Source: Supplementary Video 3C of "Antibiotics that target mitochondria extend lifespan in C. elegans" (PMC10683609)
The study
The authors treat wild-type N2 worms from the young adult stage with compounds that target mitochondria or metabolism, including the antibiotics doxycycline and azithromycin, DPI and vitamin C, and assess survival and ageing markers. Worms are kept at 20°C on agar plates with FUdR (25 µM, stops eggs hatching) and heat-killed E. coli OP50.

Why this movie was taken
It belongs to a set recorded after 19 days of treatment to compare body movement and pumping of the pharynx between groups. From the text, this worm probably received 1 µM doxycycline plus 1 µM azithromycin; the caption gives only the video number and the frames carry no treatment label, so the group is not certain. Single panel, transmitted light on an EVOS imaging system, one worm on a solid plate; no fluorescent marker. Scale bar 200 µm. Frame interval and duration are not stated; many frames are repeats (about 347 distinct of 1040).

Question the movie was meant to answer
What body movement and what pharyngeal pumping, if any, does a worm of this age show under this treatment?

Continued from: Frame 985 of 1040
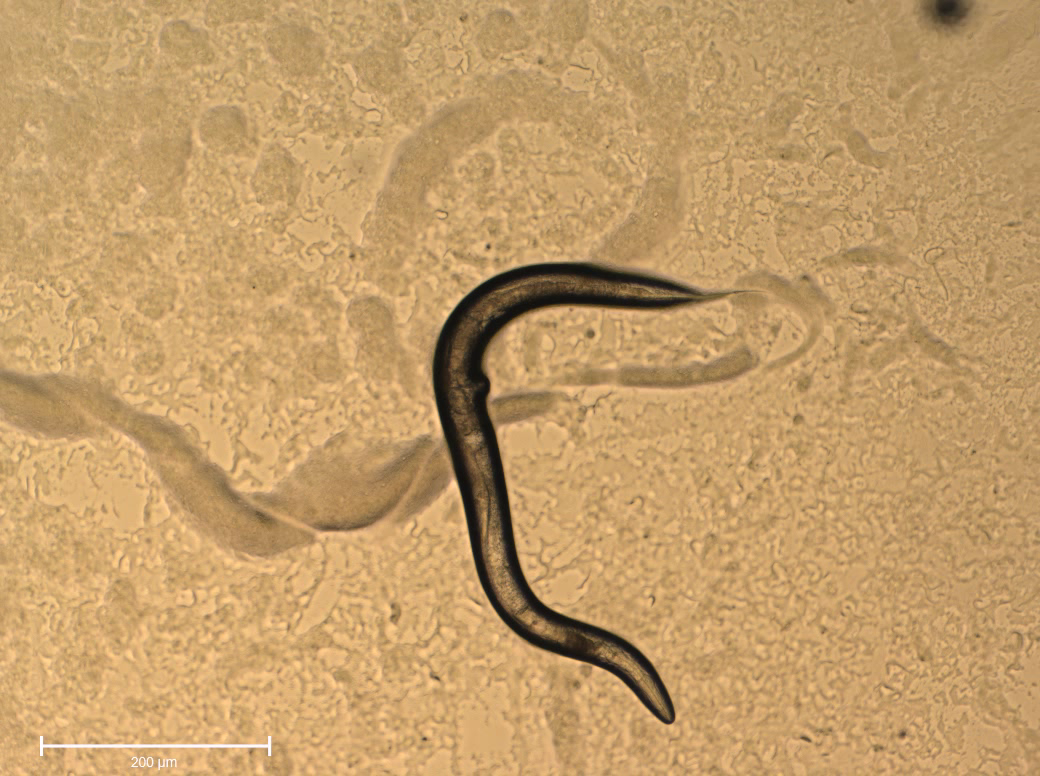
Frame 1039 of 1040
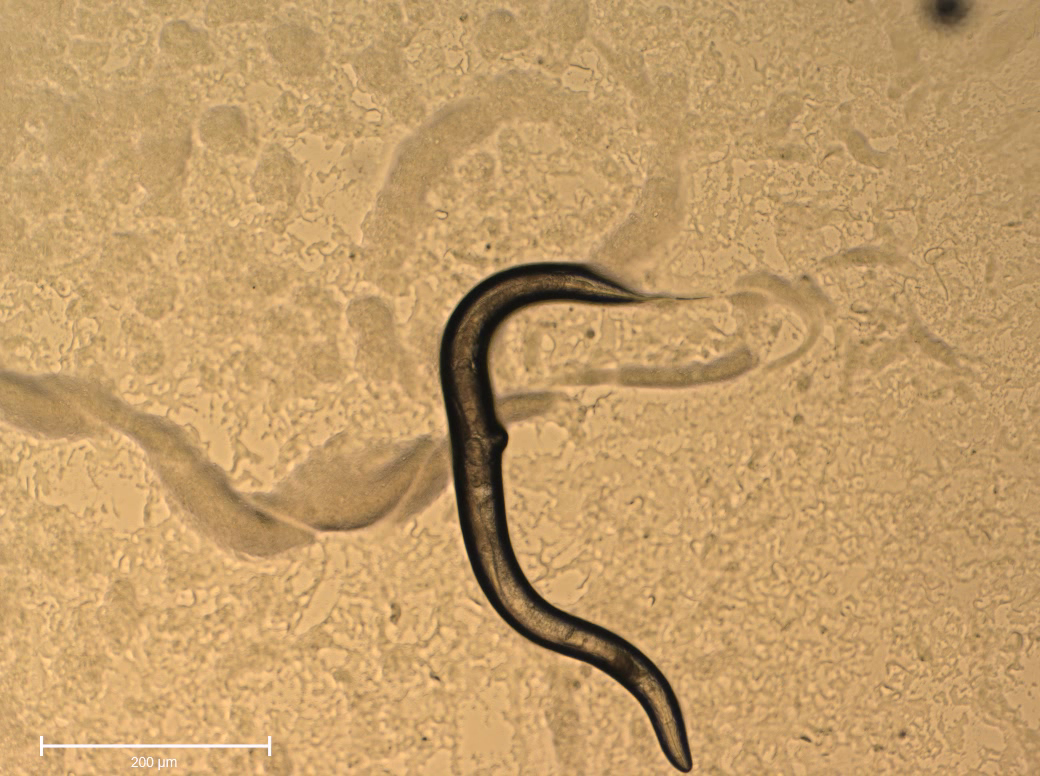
The worm finishes the movie crawling forward, with head muscles again seeding a dorsal half-wave that the trunk behind does not maintain. The nose swings further dorsally and the neck deepens that curve, while tissue slides through the ventral bend behind it, which stays nearly in place. The body advances about 40 µm along its midline, modestly faster per frame than in the two stretches before. The earlier slow spells were therefore partly reversible, although the rate is still only about half that at the start of crawling.

Between the two ventral bends, the trunk is now straight to slightly ventral. A sustained ventral steering bias or weak dorsal drive behind the neck could each produce this; a fixed dorsal muscle failure is less likely, since the first dorsal bend ran to the tail at full depth. The rear bend shifts slightly inward, suggesting mild sideways slip.

The movie therefore shows sustained, coordinated crawling in a probably 19-day-treated worm. Pumping is not shown: the grinder was resolved in some earlier frames without visible contraction, and no cycle can be followed here. Without an identified control or a known frame interval, neither absolute speed nor a treatment effect can be judged.

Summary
Crawling depends on head motor neurons starting alternating dorsal and ventral bends, and on trunk motor neurons and body-wall muscle passing those bends toward the tail. The worm held its trunk nearly still up to about frame 243. Its head curled dorsally by frame 133 and ventrally by frame 265, the second change running from neck to nose with a tailward slip of about 20 µm up to frame 221, probably a weak reversal. Forward movement began at about frame 245 and continued to frame 1039; from frame 265 the mid-body travelled roughly 650 µm, about one body length. Bends stayed nearly fixed on the agar while tissue slid through them, so they moved tailward relative to the body with little slip. A dorsal trunk bend present at the start ran to the tail by about frame 420. A deep ventral turn reversed the heading by about frame 505, and the worm then crossed its own track. One ventral bend ran off the tail between frames 721 and 985. Two later, shallower dorsal bends nearly flattened in the trunk, around frames 610–721 and 853–985, leaving only a faint dorsal curve behind the vulva. Crawling was fastest at first, about 1.4 µm per frame around frames 265–394. It fell to about 0.8 by frames 505–721 and 0.6 by 721–985, then recovered slightly.

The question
The movie answers this partly. It shows body movement clearly: the worm bends its head both ways (frames 133 and 265), then crawls forward in a coordinated way (best seen at 322, 505, 853 and 1039). The early stillness was at least partly a pause, not paralysis. Pumping is not demonstrated. The terminal bulb and a dark grinder can be made out just in front of the dark anterior intestine in some frames, most clearly around 779–853, and there the grinder keeps its place to within about 1 µm. That suggests pumping was absent or rare in that stretch, but brief contractions could fall between images, and none of the paper's other movies examined offered a clear pump to test detection. In the same set, the worms in Videos 3A and 3B show no detectable movement and the worm in 3D moves mainly its head, so this is the only one of the four that crawls. With one worm per movie, uncertain groups and no frame interval, a treatment effect or true speed cannot be judged.

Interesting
First, later dorsal bends weaken behind the neck while ventral bends persist, and the path loops ventrally. These dorsal bends are shallow from the moment the head makes them, and the first dorsal bend ran the length of the rear trunk at full depth. That argues against fixed dorsal weakness and makes a ventral steering bias more likely. Confidence is moderate for the weakening, low for the cause. Curvature tracking in many worms, with calcium imaging of dorsal and ventral muscle, would test it.

Second, the worm measures roughly 620–650 µm long by the scale bar, well below the usual 1 mm or so for an adult. Worms in Videos 1A and 3A measure about the same by their own bars, so an effect particular to this worm is unlikely. A miscalibrated bar or a small size shared through diet or culture is more likely. Confidence is moderate for the first point, low for the cause. A stage micrometer and length measurements in all groups would separate these.

Third, the worm switches from head bending to sustained crawling with no visible stimulus and keeps its bends coordinated while slowing. In other work on swimming, old worms slow greatly but keep their coordination until very old age (PMC2877737). Old worms may therefore have the capacity to crawl but start less often. Confidence is low from one event. Longer recordings, with and without a gentle touch, would test this.

